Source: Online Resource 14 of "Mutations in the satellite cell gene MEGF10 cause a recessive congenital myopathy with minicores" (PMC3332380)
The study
The authors look for the genetic cause of an unclassified inherited muscle disease in a family, and use zebrafish to test what happens when the fish version of a candidate gene, megf10, is knocked down. They inject antisense morpholinos that block splicing (four different ones, MO1 to MO4) and compare these fish with uninjected wild-type fish and fish given a standard control morpholino.

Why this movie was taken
It is one of a set of movies recording body shape and movement at 4 days post-fertilization. It shows a group of fish treated with 12 ng of MO4, designed against the exon 17–intron 17 junction of megf10. Single panel, greyscale transmitted-light view, with no fluorescent marker. The fish are tested for their response to touch; a dark rod-like object seen in the field is probably the touching tool, but the paper does not name it. A scale bar is at the left, but its value is not legible. Frame interval and duration are not stated.

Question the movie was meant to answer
What do the body shape, swimming and response to touch of MO4-treated fish look like at this age?

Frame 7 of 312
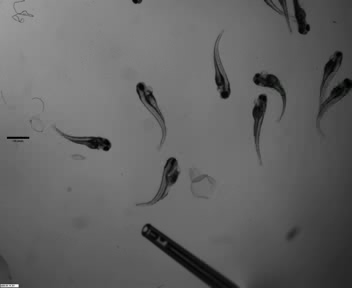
These are zebrafish larvae at 4 days, when the trunk and tail are mostly segmented blocks of striated muscle flanking the notochord. In a normal larva, touch excites sensory neurons in the skin (trigeminal on the head, Rohon-Beard on the trunk and tail). These drive hindbrain and spinal circuits, including the Mauthner cells, and motor neurons contract one flank, then alternate sides, so the fish bends and darts away within a fraction of a second. The probe tests this whole chain, so a weak escape alone would not prove a muscle fault. Megf10 is a transmembrane receptor that, in mammalian work, regulates proliferation and differentiation of muscle precursor cells. MO4 should disturb its splicing, though the frame cannot show how much protein remains.

About eleven larvae are wholly or partly in view, and they have hatched: they lie free, with what are probably shed chorions beside them. Eyes and pigment have formed, so development has not stopped early. Yet many bodies curve along the trunk or tail instead of lying straight, and some have a pale ventral bulge behind the head, possibly pericardial swelling. Their sharp outlines suggest rest, but one frame cannot separate fixed curvature from a passing bend. The probable touching tool lies near one larva's tail, without visible contact.

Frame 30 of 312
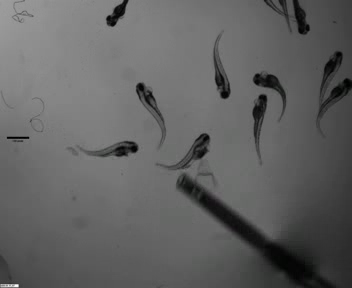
The touched larva manages only a short shift, not the darting escape described earlier. The tool reaches its tail, and it moves headfirst by about two-thirds of a body length before stopping, with its tail still bent. This could be a weak active response, but the tool may also have pushed it, and the drifting shed membrane nearby shows that the water was stirred. The picture renews only every sixth frame, so a fast C-bend could also fall between two images. When the tool returns beside its trunk, the larva stays put, though contact is unclear.

After the touch, a larva to one side advances about half a body length and reverses its tail curve, while the debris beside it does not travel with it. Its trunk muscle therefore probably contracted, perhaps triggered by water movement sensed through the lateral line. Another larva moves farther into view at about the same time. Some motor output therefore seems to survive MO4.

Most others keep the same place and curve, favouring a persistent body bend over a passing one.

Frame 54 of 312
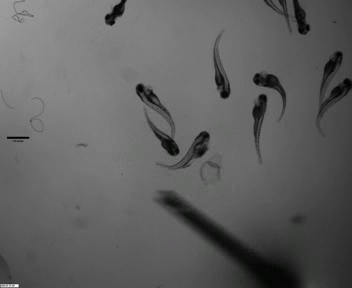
The tool now tests the larva that advanced earlier, and again no sustained escape follows. As the tool comes alongside its tail and trunk, the larva only pivots slightly. When the tool next sweeps forward, the larva travels headfirst by roughly two-thirds of a body length, turns, and stops between two neighbours. It stays there after the tool withdraws. The tool moves partly in the same direction and by a similar distance, so pushing or water flow could explain much of this; a brief muscle-driven bout is also possible. Either way, the larva does not go on to swim clear of the stimulus.

The neighbour it runs against keeps its head in place while its tail is displaced into a stronger bend, probably passively. That body can still flex, so its curve is not completely rigid. Neither this neighbour nor the first touched larva swims off despite the disturbance. Weak muscle, poor sensory or motor drive, or general ill health could each produce this.

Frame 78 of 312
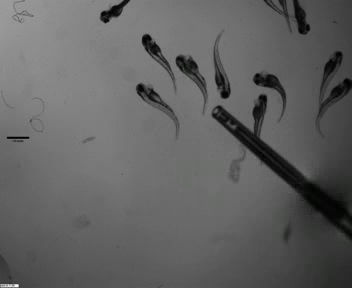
Touch now evokes a real escape: two of the three clustered larvae leave, so at least in these fish the chain from skin sensation to muscle still works. The tool reaches the pair where one's head lies close to the other's tail. In the next image, six frames on, both are about a body length away, facing away from the tool. One had pointed toward it, so it must have reversed heading, as expected when one flank contracts strongly and the tail then drives forward. Passive pushing fits poorly, because the third larva barely shifts and the shed membrane is not carried along. One may have set off the other by contact or water movement.

Both go a little farther, then stop, still curved. This weakens the earlier impression of generally poor escape: output can be brisk, though short-lived here.

The tool next arrives near the head of another larva and over or beside a neighbour's tail. Neither has moved yet, but contact is uncertain.

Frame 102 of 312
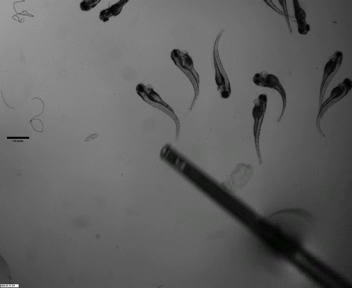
One larva now makes a fast, sustained swim, so in this fish trunk muscle and motor drive can still carry it clear of a disturbance. As the tool sweeps to the tail of the middle larva of the left-hand group, the neighbour ahead blurs with speed and then leaves its place. A head soon comes to rest beside the larva at the edge of the view. It is probably the same fish, having passed partly out of sight and travelled a body length or more. The tool did not visibly touch it, so water movement sensed by the lateral line or inner ear is a likely trigger.

The larva nearest the tool tip only edges forward, its tail swinging aside, and then stays. A push or a brief weak contraction could do this. The head-on larva remains still even as the shaft passes over or beside its head, though contact is uncertain. Responsiveness therefore varies among MO4 fish, perhaps through unequal knockdown or general health.

The tool finally waits near another tail, with no response yet.

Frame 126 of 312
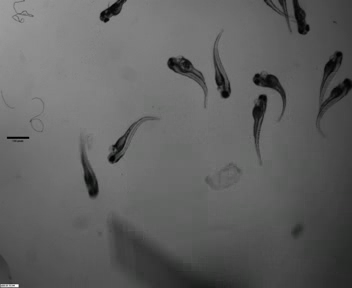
Direct touch now produces a fast turn, the clearest sign yet that this reflex survives in some MO4 fish. As the tool sweeps across the tail of the larva it was waiting beside, the body blurs in a sharp bend. In the next image, six frames on, the fish rests over half a body length away, its heading swung by roughly a right angle. One-sided trunk contraction fits this better than a push, since the fish moves against the sweep. It then stays put, and its tail keeps the same sense of curve, which suggests a lasting bend rather than a held contraction.

A larva at the edge, probably the earlier fast swimmer, travels nearly three body lengths without a visible pause. Its step lengthens from about half a body length per new image to nearly a whole one, so its motor circuits can sustain and strengthen a rhythmic drive. Its tail is indistinct in each of these images, as expected while it beats.

The neighbour behind only pivots, possibly passively, and most others stay still, so responsiveness remains uneven.

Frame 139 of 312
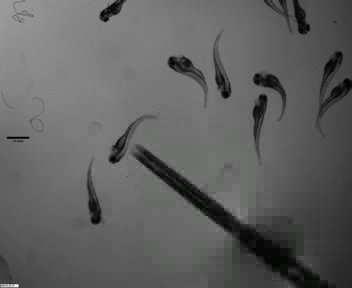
The fast-swimming larva ends its bout with one last glide or weak beat, then rests. It moves forward by a little under half a body length while the tool is being withdrawn, so no push from contact explains the move, and it keeps the same place and heading afterwards. Its tail sharpens once it stops, which makes beating a likelier cause of the earlier blur, although settling into focus remains possible. Its trunk at rest is only gently curved, whereas several others keep stronger bends, so body shape varies among these MO4 fish, as responsiveness does.

The tool returns and comes down to the larvae's level beside the trunk of the neighbouring larva. That fish has not moved in the image of its arrival, but a narrow gap seems to remain, so its stillness is not yet a failed touch response. The others also hold their places and curves, showing little spontaneous swimming over this interval; resting is normal between bouts in zebrafish larvae, so this alone does not show weakness.

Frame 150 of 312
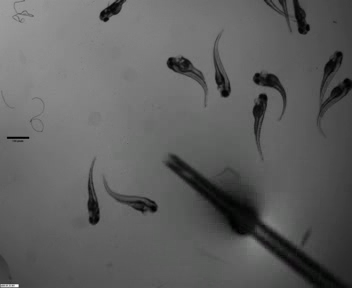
The larva beside the tool now makes a rapid turn and a short swim, so its earlier stillness was not an inability to move. Between one image and the next it turns through somewhat more than a right angle and shifts about one body length, as the tool moves off its trunk. The tool moves only about half as far and in a different direction, so one-sided trunk contraction followed by a brief tail drive is more likely than dragging, though contact may have triggered or assisted it. Touch or water movement could be the cue.

It ends facing toward the side where the tool lay, whereas touch in younger zebrafish drives a first bend away (PMC4904276). The movement itself falls between images, so a bend away followed by a counter-turn is possible. Its tail also curves to that side both before and after, so a lasting body bend may bias its turns, but one turn cannot show this.

The body is sharp in its new position, so the fish is probably already at rest. Its neighbour and the others barely move.

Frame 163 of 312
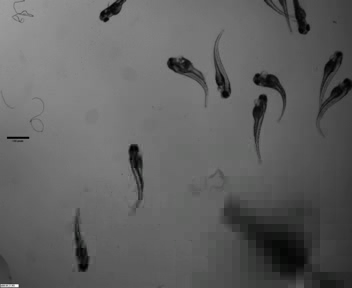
Direct touch now drives a strong turn but again little travel: this larva, probably the one that turned last time, can contract its trunk but does not swim clear. It lies still while the tool is away. When the tool returns against its trunk, the body blurs and swings through roughly a right angle, with its tail still beside the tip. As the tool pulls back, the fish moves headfirst by under half a body length in roughly the opposite direction, so a short tail drive fits better than dragging. The turn is away from the tool, as in a typical escape, but also toward the side of its existing tail curve, so it cannot separate normal reflex from a bend-biased turn.

The neighbour advances headfirst by about half a body length, then about a quarter more, without visible contact. Its muscle probably contracted, cued by water movement, though flow may have helped. The distant larvae keep their places and curves, so the stimulus acted locally.

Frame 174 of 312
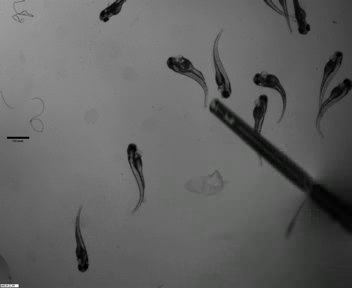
No larva starts a bout over this interval, including the fish around the returning tool. The two that turned or advanced last time now rest where they stopped, keeping their body curves, as expected between bouts.

The tool arrives quickly at a resting group, with its tip just in front of the head-on larva, close to another's tail tip, while its shaft crosses the line of a third fish's tail. All three have kept their places and posture as it arrives; any slower response would not show yet. The head-on fish was also still earlier, but a gap seems to remain before its head. The crossed tail emerges beyond the shaft undisplaced, so the tool may lie above it. Trigeminal or Rohon-Beard endings may therefore not have been stimulated, and the shed membrane's slight shift suggests only modest flow nearby.

A higher threshold, habituation, poor sensory or motor drive, or weak muscle could also keep these fish still; without certain contact, this is not a failed touch response.

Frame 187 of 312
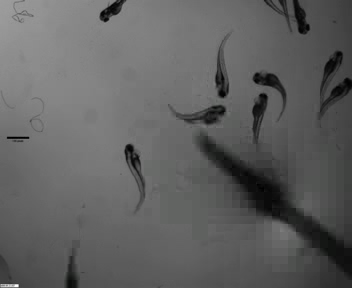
Touch again evokes a large turn in one fish, while a second starts to swim from well beyond the tool's reach. The larva whose tail tip lay near the tool only pivots slightly until the tip sweeps back against its tail. Its body then appears as a strongly bent blur and, as the tool withdraws, lies with its heading swung by about 130 degrees. One-sided trunk contraction probably turned it, but it shifts partly the same way as the tool, so dragging or flow may have helped. Its tail keeps its earlier sense of curve, again favouring a lasting body bend.

In the newest image, the distant straighter larva has moved headfirst by about half a body length, leaving only its hind part in view. A nearer fish between it and the tool barely shifts, so this is probably an active bout, either spontaneous or cued by water movement. The head-on larva only pivots slightly, perhaps passively.

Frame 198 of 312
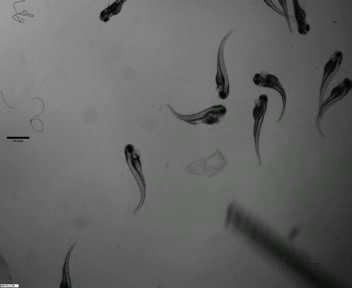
The larvae are resting between bouts: none clearly starts a new swim, even as the tool is quickly withdrawn. The fish that had just turned keeps its new heading and the same tail bend after the tool has moved well away. Its curve is therefore not being held by contact with the tool, and a lasting body bend remains more likely than a sustained contraction. Its neighbours, including the head-on larva, also keep their places and curves. The shed membrane scarcely drifts once the tool has gone, so flow around them was probably weak, and their stillness does not test touch sensation or muscle strength.

The distant straighter larva has nearly stopped with its tail still at the edge of the view. The tail tip has nearly the same place, while the visible part shifts slightly into a gentle curve and sharpens. This may be a pause or the end of its bout; its head and trunk are out of view, and a single new image cannot tell which.

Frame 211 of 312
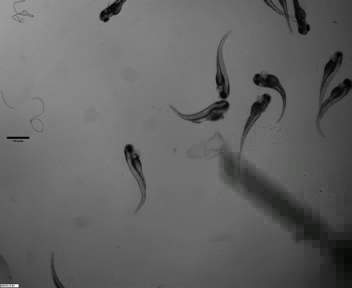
One larva gives way to the tool without escaping. When the tool drops beside its trunk and tail, the fish at first keeps its place. As the tip then edges closer, its tail swings away by about a third of its body length while its head barely moves. A push or water flow could swing the tail this way, and so could a weak one-sided contraction, but no headfirst travel follows. It stays there in the next image, as the tool sweeps past its tail. Contact looks more likely than last time but remains uncertain, so this suggests poor escape without proving muscle weakness.

The distant straighter larva moves again. Between two images its tail swings to the other side, then stays there. Nearer fish hardly move at that moment, so its trunk muscle probably contracted, spontaneously or cued by water movement.

The larva lying against the head-on fish tilts slightly, probably passively, since the shed membrane also drifts. The strongly bent neighbour keeps its posture, again favouring a lasting body bend.

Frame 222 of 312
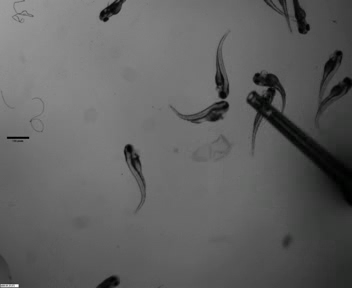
The distant straighter larva starts another bout, while the fish under the tool shows only a small shift as it is touched. As the tool drops quickly to the larvae's level, the distant larva's tail leaves the edge and a head appears well to one side, facing back into view. It is probably the same fish, which turned and swam partly out of sight. Nearer fish barely move, so its trunk muscle probably drove this, spontaneously or cued by water movement.

The tool had been hanging out of focus over the other larva's tail, probably without touching it. Now it lies across the trunk near the head: the tail has swung and the fish has shifted slightly headfirst. A push, flow or weak contraction could do this. Contact looks likely, and no escape is visible in this first image after it, though a later start cannot yet be excluded. Pinning, habituation, or sensory or motor faults could all mimic weak muscle. The strongly bent neighbour keeps its visible curve.

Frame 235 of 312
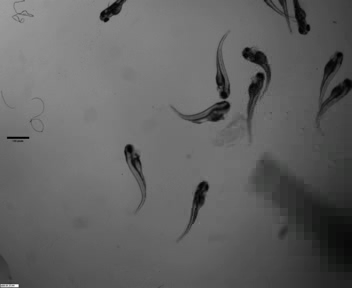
The distant straighter larva swims fully into view and then stops, one of the clearest bouts in this group. Its body is a blur as it crosses from the edge, and it then comes to rest about two body lengths from where its head last lay. The tool is far away and the resting larva nearby keeps its place, so trunk muscle and motor drive probably carried it, spontaneously or cued by water movement. At rest it is only gently curved. In this fish, straighter shape and longer travel go together, but one animal cannot link them.

The larva that lay under the tool keeps its place as the tool lifts off, so that likely touch did not set off an escape. When the tool returns beside the tested pair, both larvae shift by up to about 40% of a body length, the lower one headfirst. The tool advances the same way and the shed membrane also drifts, so pushing or flow could explain this; brief contractions remain possible. Neither swims clear as the tip comes close or after it withdraws. The bent larva remains strongly curved in its new position, again favouring a lasting body bend.

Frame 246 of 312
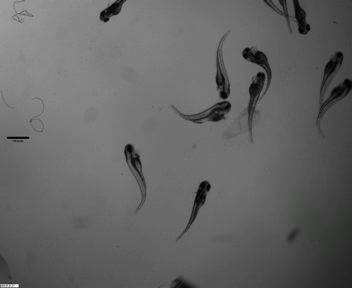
The larvae in view stay at rest as the tool is quickly withdrawn, so none of them starts a clear bout. The tested pair keep the positions they reached last time. One is still strongly curved after the tool has gone, which again suggests a lasting body bend rather than one held by contact. The straighter larva, which had just swum in, pivots only slightly. The shed membrane and a suspended particle drift at about the same moment, so water flow probably explains this better than muscle contraction.

A dark, blunt object now shows at the edge of the view behind the straighter larva's tail. It is as wide as the tool, and the tool has just left its earlier place, so it is probably the tool's tip being brought round rather than another larva.

With no contact, this stillness does not test touch sensation or muscle strength.

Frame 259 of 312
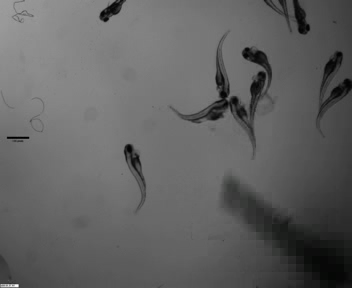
Touch to the tail probably triggers a brisk escape in the straighter larva, so its path from skin endings to trunk muscle still works. The tool sweeps across the place where its tail lay, and the body is already a headfirst blur beyond the tip. It stops about one and a third body lengths away, its heading swung by roughly 40 degrees. The sweep runs partly the same way at first, so the touch may have added a push, but the fish goes on as far again while the tool draws back. A suspended particle near its path shifts only slightly, so muscle fits better than bulk flow. The shed membrane moves only near the fish's stopping place, probably in its wake.

The bout ends among resting larvae, so collision may have stopped it rather than fatigue. The larva it meets head to head is nudged slightly, yet neither it nor the others swim off, and their body curves persist. Responsiveness therefore remains uneven among these fish.

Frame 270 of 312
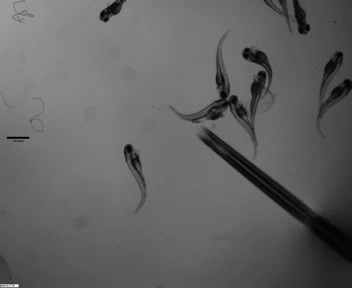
The larvae stay at rest, including the three whose heads nearly meet after the last escape. The straighter fish shows no second bout and has stopped among its neighbours, even as the tool drops quickly to their level and comes close. The tip lies just short of one clustered larva's ventral trunk, and the shaft lies near another's tail tip, but narrow gaps seem to remain. Skin endings may therefore not have been touched.

The drop must have stirred the water, yet that tail tip and the shed membrane shift only slightly, so any flow reaching the lateral line was probably weak. Earlier in this movie, water movement sometimes seemed to be followed by bouts, so a cue below threshold, habituation (known for touch escapes in zebrafish larvae, PMC6449028) or poor responsiveness could each explain the stillness now. With one image since the tool arrived, it is not yet a failed touch response. The differing body curves also persist, as expected of lasting shape rather than passing contraction.

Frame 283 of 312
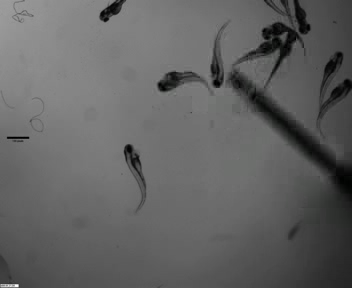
A sweep through the clustered larvae now sets off one clear escape and displaces three others, so touch-driven trunk contraction still works in at least one more MO4 fish. The tool crosses the larva whose tail tip it had come beside and reaches the meeting heads. One of the trio then nearly reverses its heading and ends with its head about a body length away, facing away from the tool. The tool moves in another direction, so a one-sided contraction and tail drive fit better than dragging. Its tail keeps the same sense of curve, favouring lasting shape.

Three larvae come to lie together, half to one body length along the sweep. Two have turned to face away and may have swum, but push or flow could explain much of it. The strongly bent one keeps its posture and heading, as if carried. The trio's remaining fish shifts slightly tail-first, probably passively. Only one blurred image catches the sweep, so who moved first is hidden. Distant larvae stay still, so the stimulus acted locally.

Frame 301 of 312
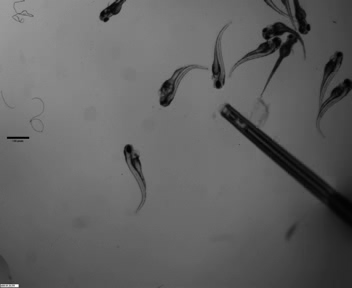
The larva that probably escaped last makes one further brief turn, then rests, while the larvae swept together stay still. As the tool quickly pulls back to their near side, this fish's head and trunk blur, and it settles with its heading swung by roughly 45 degrees, almost without forward travel. The tip is about a body length away and the larva between them barely shifts, so a trunk contraction cued by water movement is plausible. Flow could also have pivoted it, because head and tail swing in opposite directions, its curve keeps the same sense, and the shed membrane drifts elsewhere near the tool.

The three clustered larvae keep their places even after the tool has left, so it was not pinning them there. The strongly curved one remains bent. The tail uncovered beside it is nearly straight, although both fish it could belong to looked curved before the sweep; some of the visible bend may therefore depend on how a fish is rolled. None of these fish swims on, but without fresh contact this does not test touch sensation or muscle strength.

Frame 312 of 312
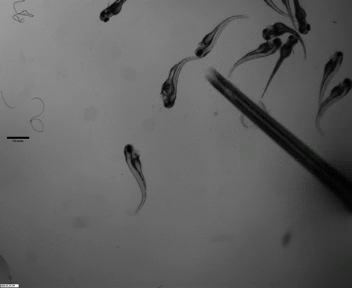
The larva nearest the tip gives way to the tool without a clear escape, in a last likely touch to the head, where trigeminal endings would sense it. It rests with the tool just ahead of its snout. Then, by the next and last image, the tool has swept across the place where its head lay; the head is carried back by over half a body length and the heading swings by roughly 40 degrees. The head moves with the tool, by the same distance, so a push fits best, although a brief contraction could be hidden and the movie ends before any headfirst swim could show. Its curve keeps the same sense. The neighbour's tail is displaced slightly, probably passively, and the others stay at rest.

Over the movie, these MO4 fish show varied body curvature and uneven, mostly short bouts, yet several can still contract the trunk briskly. Reduced muscle function could contribute, but so could bent bodies, neural faults or morpholino toxicity; the control fish are needed to judge this.

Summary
In a zebrafish larva, touch excites skin sensory neurons, which drive hindbrain and spinal circuits; motor neurons then contract trunk muscle on alternate sides. Frame numbers are the only times available, and the picture changes only every sixth frame, so first bends and reaction times are hidden. At frame 7, about eleven MO4 larvae lie at rest, many with curved bodies and some with a pale ventral bulge. Early touches (7–54) bring only short shifts, some perhaps pushes. From 54 to 78, two clustered larvae make a real escape. One then swims fast and almost certainly without pause for nearly three body lengths (102–126), while another turns sharply when touched by 126; turns and short bouts follow to 163. Another large turn comes by 187, whereas a probably touched larva fails to escape (198–235). A straighter larva swims about two body lengths (222–235) and escapes a tail sweep (246–259). One more clear escape comes between 270 and 283; at 312 a larva is probably only pushed. Most bouts end quickly, and rest fills the intervals. Several curves persist, including after moves, so they are probably lasting shape rather than held contraction.

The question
The movie answers this partly. MO4 larvae vary from gently to strongly curved, some with possible pericardial swelling (frames 7, 126, 187, 246, 312). Between stimuli they mostly rest, and bouts are usually short, although one larva covers nearly three body lengths (102–126). Touch responses are uneven: clear escapes or turns occur by 78, 126, 163, 187, 259 and 283, while weak or absent responses occur by 30, 54 and 235. In the paper's control movies (Online Resources 7 and 8), the uninjected and control-morpholino larvae have straight tails and, once touched on the tail, leave the view within one or two new images. The control-morpholino larva also rests for long spells, even with the tool close, so rest without contact is not abnormal; curvature and failure to swim clear after touch are. Contact here is often uncertain, and pushing, flow and missed fast bends limit scoring. The movie cannot show whether muscle, nerve, body shape or toxicity is responsible.

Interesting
1. Several larvae seem to rest on their flank, yolk to one side (187, 246), so their visible tail bend is probably dorsoventral. Left–right contraction would not easily hold such a bend, and balance may be impaired. A swept larva's tail that looks straight afterwards (301) also suggests that visible curve depends on roll. Confidence: moderate. Test: side and top views, swim bladder and otolith checks, notochord and muscle-fibre staining, and anaesthesia to see whether the curve remains.

2. The straightest larva makes some of the longest bouts (222–259), while a strongly curved one shows no clear active bout. Severity of shape and movement may rise together with knockdown, or bending may itself hinder swimming; the straightest fish may also look straight because it stays upright. Confidence: low, few animals. Test: high-speed tracking of each fish, then its curvature and megf10 splicing by RT-PCR, with mRNA rescue.

3. Pale bulges behind some heads (7, 126) could be pericardial oedema, so poor circulation or morpholino toxicity might reduce movement. Confidence: low to moderate. Test: heartbeat and blood-flow imaging, p53 co-knockdown, and a megf10 mutant.

